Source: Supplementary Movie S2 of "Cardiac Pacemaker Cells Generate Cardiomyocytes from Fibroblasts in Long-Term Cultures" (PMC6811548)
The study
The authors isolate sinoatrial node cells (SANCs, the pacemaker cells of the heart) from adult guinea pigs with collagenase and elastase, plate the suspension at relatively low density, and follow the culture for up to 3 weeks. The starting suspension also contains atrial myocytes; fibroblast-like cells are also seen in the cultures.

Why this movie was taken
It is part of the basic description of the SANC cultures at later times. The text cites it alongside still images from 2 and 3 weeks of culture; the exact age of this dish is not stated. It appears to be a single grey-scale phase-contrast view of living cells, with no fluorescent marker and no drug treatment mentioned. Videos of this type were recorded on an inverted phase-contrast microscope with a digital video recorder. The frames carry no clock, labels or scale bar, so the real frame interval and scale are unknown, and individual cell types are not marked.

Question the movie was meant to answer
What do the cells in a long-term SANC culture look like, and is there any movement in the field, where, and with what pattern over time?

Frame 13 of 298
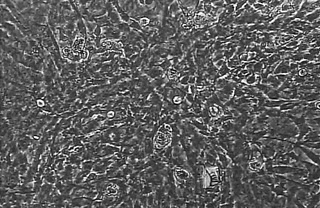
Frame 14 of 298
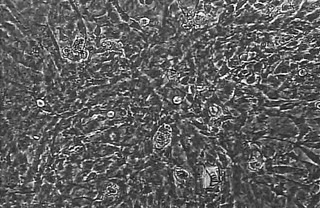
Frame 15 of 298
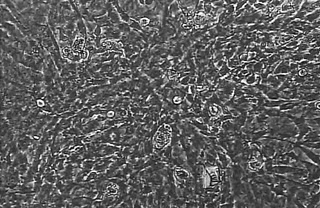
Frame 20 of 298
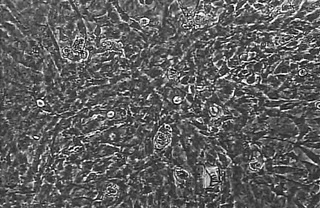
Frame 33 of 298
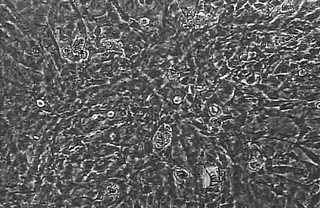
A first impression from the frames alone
Distant parts of a dense long-term node culture beat together, one to one, in all 16 contractions. Seen: both regions gather and recoil in every beat, with onsets about 17.5 to 19.4 frames apart, while other parts of the same frames stay still. Stage movement or a video refresh therefore cannot explain it. Known: gap junctions can entrain pacemaker cells and drive atrial myocytes. Inference: cells that were enzymatically separated have probably rebuilt electrical coupling across the layer, so a functional pacemaker-driven sheet exists late in culture. One contractile group dragging a shared sheet remains a partial alternative.

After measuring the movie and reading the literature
Cultured heart pacemaker cell patches beat in step
In one old dish of heart pacemaker cells, contracting patches on the left and right of the view shorten together in all 16 beats, which is the synchronised beating of merging clusters that the paper itself reports.

First, what could not be tested: this is one phase-contrast field with no calcium, voltage, drug or cut, so the cause of its synchrony is untested.

What is seen is firm. The dense layer contains an inverted-V territory that contracts 16 times. Measured separately, left and right meshes pair in 16 of 16 beats. Their intervals, which wander between about 17.5 and 19.3 frames, wander together (r = 0.98), and the right leads in 16 of 16 by 0.21 +/- 0.09 frame. With borders removed, 123 of 493 blocks move more than half a pixel, up to 1.40, against a rest-to-rest maximum of 0.06. That excludes stage, focus and codec artefacts. It also trims the claim: 45% of blocks change visibly, but only a quarter moves that far, and a moving bridge joins the sides.

Is one group dragging the rest? I added that test. Tissue shortens at three foci, one left and two right, and stretches between them, in 16 of 16 beats, always beyond the rest-to-rest null. Active contraction on both sides is the natural reading. In another dish (S6) two parts beat together (|r| = 0.996); after one crush the lower falls to noise while the upper goes on, so a contracting neighbour did not visibly drag it. That is n = 1, and the crush may have torn the link. Coupling in S2 follows from the shared fluctuations; that it is electrical rather than mechanical is inference.

Evidence against a general sheet comes from the calcium movies: S4 holds 2 rhythms and S5 holds 6, although the text cites both for synchrony. Synchrony between sub-clusters therefore repeats in 1 of 5 movies opened; S1 adds one compact cluster, and S3 cannot test it.

The paper already reports this. It says that 'several clusters combined to synchronise with each other', driven by a few pacemaker cells coupled electrically to their surroundings, and it cites S2 for the expansion of beating areas. Supplementary Fig S2 maps three synchronised sub-clusters by crushing cells. The reader's idea of separated cells rebuilding contacts differs from the authors' view that most beating cells are new and fibroblast-derived. Related synchrony is known across fibroblast links (PMC3123623) and in mouse node culture (PMC13419512).

What is left as new is a per-beat timing and strain map of one field. Real, ordinary, scored low.

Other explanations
One contractile group drags a passive sheet: about 4%. For: the regions are continuous and fringe motion is probably passive. Against: three shortening foci and a stretched wedge in 16 of 16 beats; in S6 the lower part stops while its neighbour contracts. Heterogeneous stiffness could in principle concentrate strain, so this is not zero. Active groups paced mechanically (stretch) rather than electrically: about 13%. For: they pull on each other, and mechanical communication between beating heart-cell aggregates has been proposed (PMC8313529, search result only). Against: right leads left by only 0.21 frame. Cannot be tested in this movie. Independent groups at the same rate by chance: <1%; shared fluctuations exclude it, and the 2 and 6 rhythms in S4 and S5 show what uncoupled groups look like. Stage, focus or codec artefact: <1%; rest-to-rest displacement is at most 0.06 px.

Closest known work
Nearest: PMC6811548 (source, opened): same finding and interpretation, plus a crush test; what is left is only per-beat timing and a strain map of S2. PMC3123623 (opened at passages): two cardiomyocyte networks joined by fibroblasts synchronise, with slower conduction as fibroblast number rises; an engineered chip line without node cells. PMC13419512 (opened at passages): dissociated adult mouse node culture with widespread synchronised bursts on day 10; different species, electrode arrays. PMC8178324 (search result only): clustered cardiomyocytes synchronise intervals. PMC9750028 (search result only): model of coupled node cells synchronising.

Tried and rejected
Dense TV-L1 flow was too noisy at sub-pixel motion; block correlation replaced it. Border blocks gave false vectors and were excluded. Conduction velocity not claimed: no clock or scale, delays below one frame, compressed video. The early patch at the top edge (-0.67 frame) touches the border and was not used. The far-left 'island' has rms change 2.0 with drift and was not used. Cross-correlation of S6 sites over the whole movie was spoiled by scene cuts, so single segments were used. One-tile groups in S4 and S5 (46.25 and 114.67 frames) were dropped as likely spurious. No metadata for the frame rate.

